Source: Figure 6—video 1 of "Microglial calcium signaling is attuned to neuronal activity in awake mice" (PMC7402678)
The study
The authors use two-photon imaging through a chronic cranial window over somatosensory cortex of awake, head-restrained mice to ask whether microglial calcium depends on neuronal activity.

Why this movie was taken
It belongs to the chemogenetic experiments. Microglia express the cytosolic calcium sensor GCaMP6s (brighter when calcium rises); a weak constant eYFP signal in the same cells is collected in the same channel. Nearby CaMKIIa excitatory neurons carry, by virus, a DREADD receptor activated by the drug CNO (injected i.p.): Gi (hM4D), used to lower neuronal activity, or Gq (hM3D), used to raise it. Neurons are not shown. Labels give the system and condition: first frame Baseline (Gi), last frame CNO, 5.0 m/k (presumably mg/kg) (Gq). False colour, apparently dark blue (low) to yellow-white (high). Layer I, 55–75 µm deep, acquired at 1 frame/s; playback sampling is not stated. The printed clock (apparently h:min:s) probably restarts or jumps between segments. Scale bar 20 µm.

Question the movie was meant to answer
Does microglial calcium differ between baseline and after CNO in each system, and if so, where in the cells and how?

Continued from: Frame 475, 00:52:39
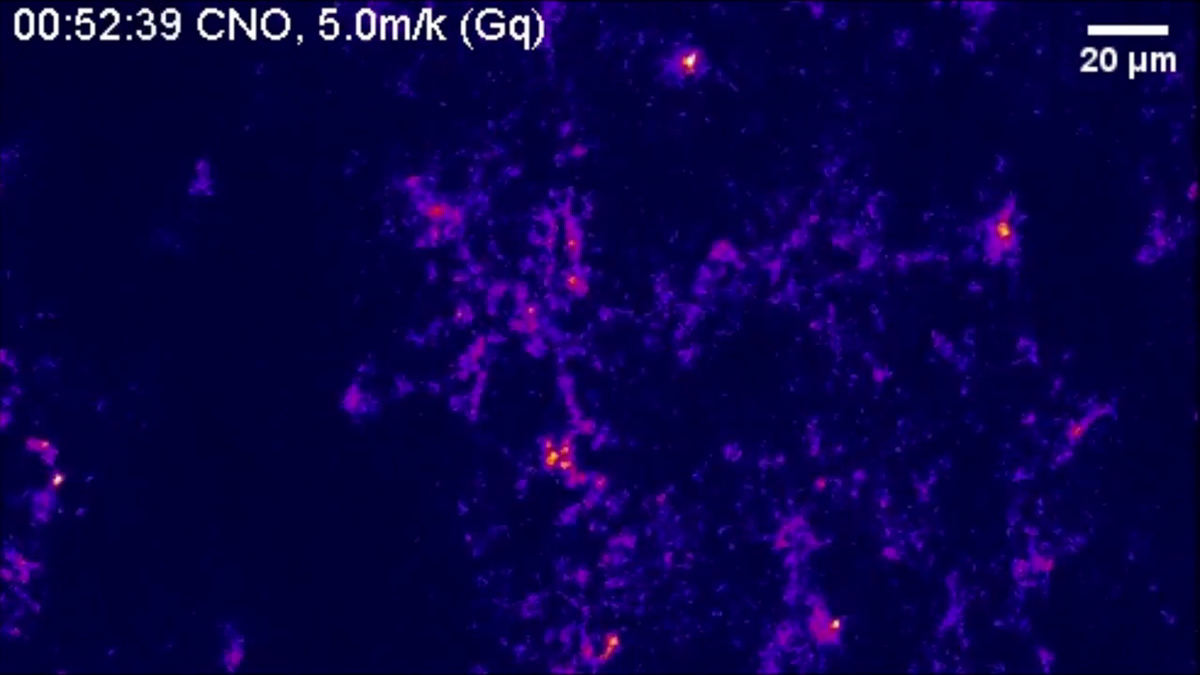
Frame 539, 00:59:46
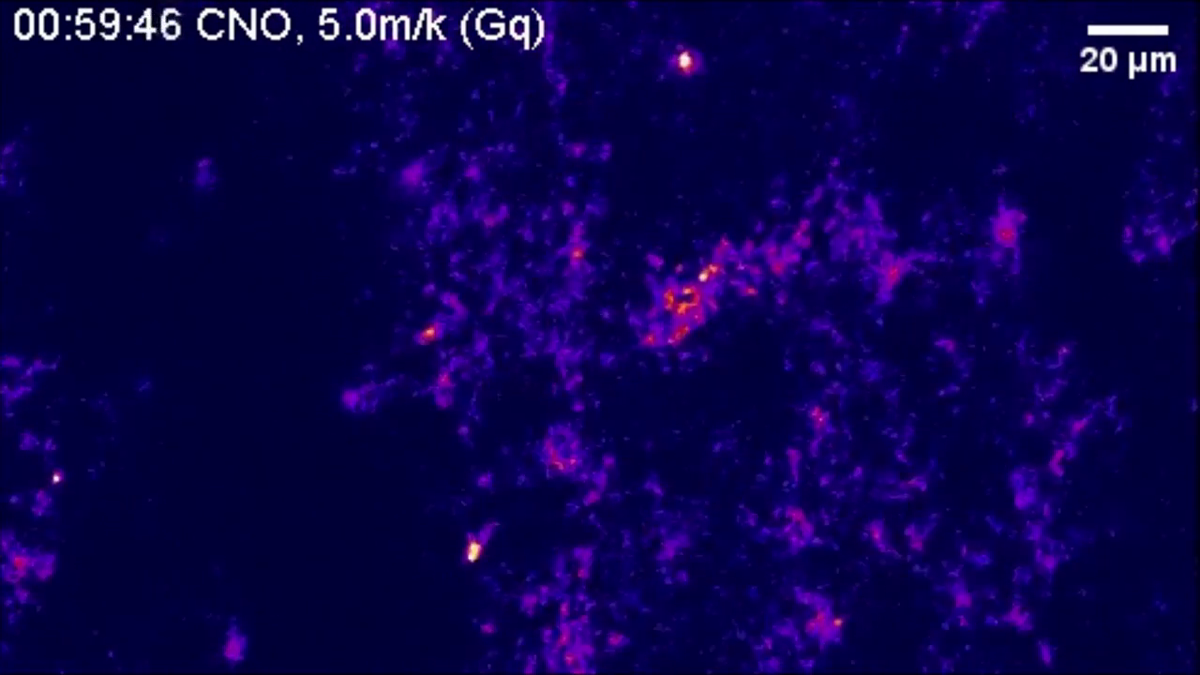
With Gq-expressing neurons presumably still driven by CNO, microglial calcium rises become larger and recruit whole groups of branches. Branches beside the right-hand cell and the central patch rise together near 55:30. At 55:53 star-like branches across about 45 µm between them flare and fall within roughly 10 s, a multi-branch event like those in the Gi field. From 56:27 to 57:20 the upper-left microglia triples in brightness over about 25 µm. Its compact centre, perhaps the soma, stays high after its branches fade, so cell bodies are not always spared.

The central patch is raised again from 57:07 to 58:00 over about 20 µm, and at 57:33 a lower-centre arbor brightens across 30 µm, condensing to two patches; one fades by 58:07, the other lasts about a minute longer. The central patch flares once more at 59:46 with branches toward the right-hand cell. These processes were already visible, so repeated store release and clearance explain this better than branch arrival. Short field-wide losses near 58:20 and 59:27, when the right-hand cell body also dims, are focus shifts.

Across both fields, transients are more frequent after CNO, mainly in processes, whether neurons are quieted or driven. That suggests microglia respond to departures from normal activity; without a CNO-only control, drug, time or movement effects remain possible.

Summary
Microglia in layer I hold small cell bodies and survey nearby synapses with fine processes, whose calcium GCaMP6s reports. In other work, receptor-driven store release raises this calcium and pumps clear it. In the Gi field before CNO (0:00–14:53), calcium stayed low, with small local rises, the clearest near 8:40. After CNO, presumably with neurons quieted, more fine processes were visible at 45:07. Many branches across about 50 µm were recruited over 20 s from 48:00, pulsed twice and fell by 49:00. An arbor at the bottom edge fired repeatedly, and a second multi-branch event at 59:46 was fading by 59:53.

In the Gq field, baseline was again quiet apart from local flickers. After CNO, presumably with neurons driven, a mesh of fine processes was visible at 45:07. Short stretches fired out of step, then larger events followed: about 45 µm of branches at 55:53, an upper-left cell with its compact centre at 56:27, and a lower-centre arbor at 57:33.

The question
The movie answers partly. Microglial calcium differs from baseline after CNO in both systems: signal is higher and transients are more frequent, mainly in processes and asynchronously, with occasional multi-branch events. Counted the same way over 15 minutes each, local rises went from about 30 to 140 (Gi) and from 50 to 245 (Gq), and those covering at least 100 µm² from 2 to 22 and 1 to 28. Their number still grew within each CNO period. The 14:53 and 45:07 frames show the spread of process signal; 48:00–49:00 and 59:46–59:53 (Gi) and 55:53–58:00 (Gq) show transients best. Both directions of activity change therefore seem to favour process calcium, though one field each cannot establish this or rank their strength. A wider visible mesh offers more sites to count, constant eYFP complicates resting levels, and extension or focal shift could reveal processes. An awake, undrugged field in the study's isoflurane movie already shows a dense process mesh, so a mesh alone is not a drug response. Neuronal activity is not shown, nor is a CNO-only control. Elsewhere, silencing neurons with TTX reduced process events [PMC12772526], so the effect of quieting may depend on how it is done.

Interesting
1. In the Gi field, processes outline a round dark space about 20 µm across; the outline flared at 46:30 and again with neighbouring branches from 48:20. It may be microglial contact with a vessel or a cell body. The outline is clear, its identity uncertain; a vascular dye or neuronal label would decide.

2. One central Gq patch fired repeatedly (about 49:07, 51:20, 52:07, 55:30, 57:07–58:00, 59:46), with later events longer or wider. It may be a microdomain beside an active synapse, a recurring ATP source or a sensitised branch. The repeats are clear, the cause speculative; imaging neuronal calcium or an ATP sensor alongside, with P2Y12 block, would test it.

3. Process signal became denser in both fields after CNO and kept growing, yet parts of the left stayed dark. Branches may extend toward, or be sensitised in, regions where DREADD-expressing neurons are affected. Confidence is low, because uneven expression, vessel shadow or focal tilt could explain it, and signal was already rising late in the Gq baseline. Z-stacks with a calcium-insensitive red label and a DREADD expression map would separate these.

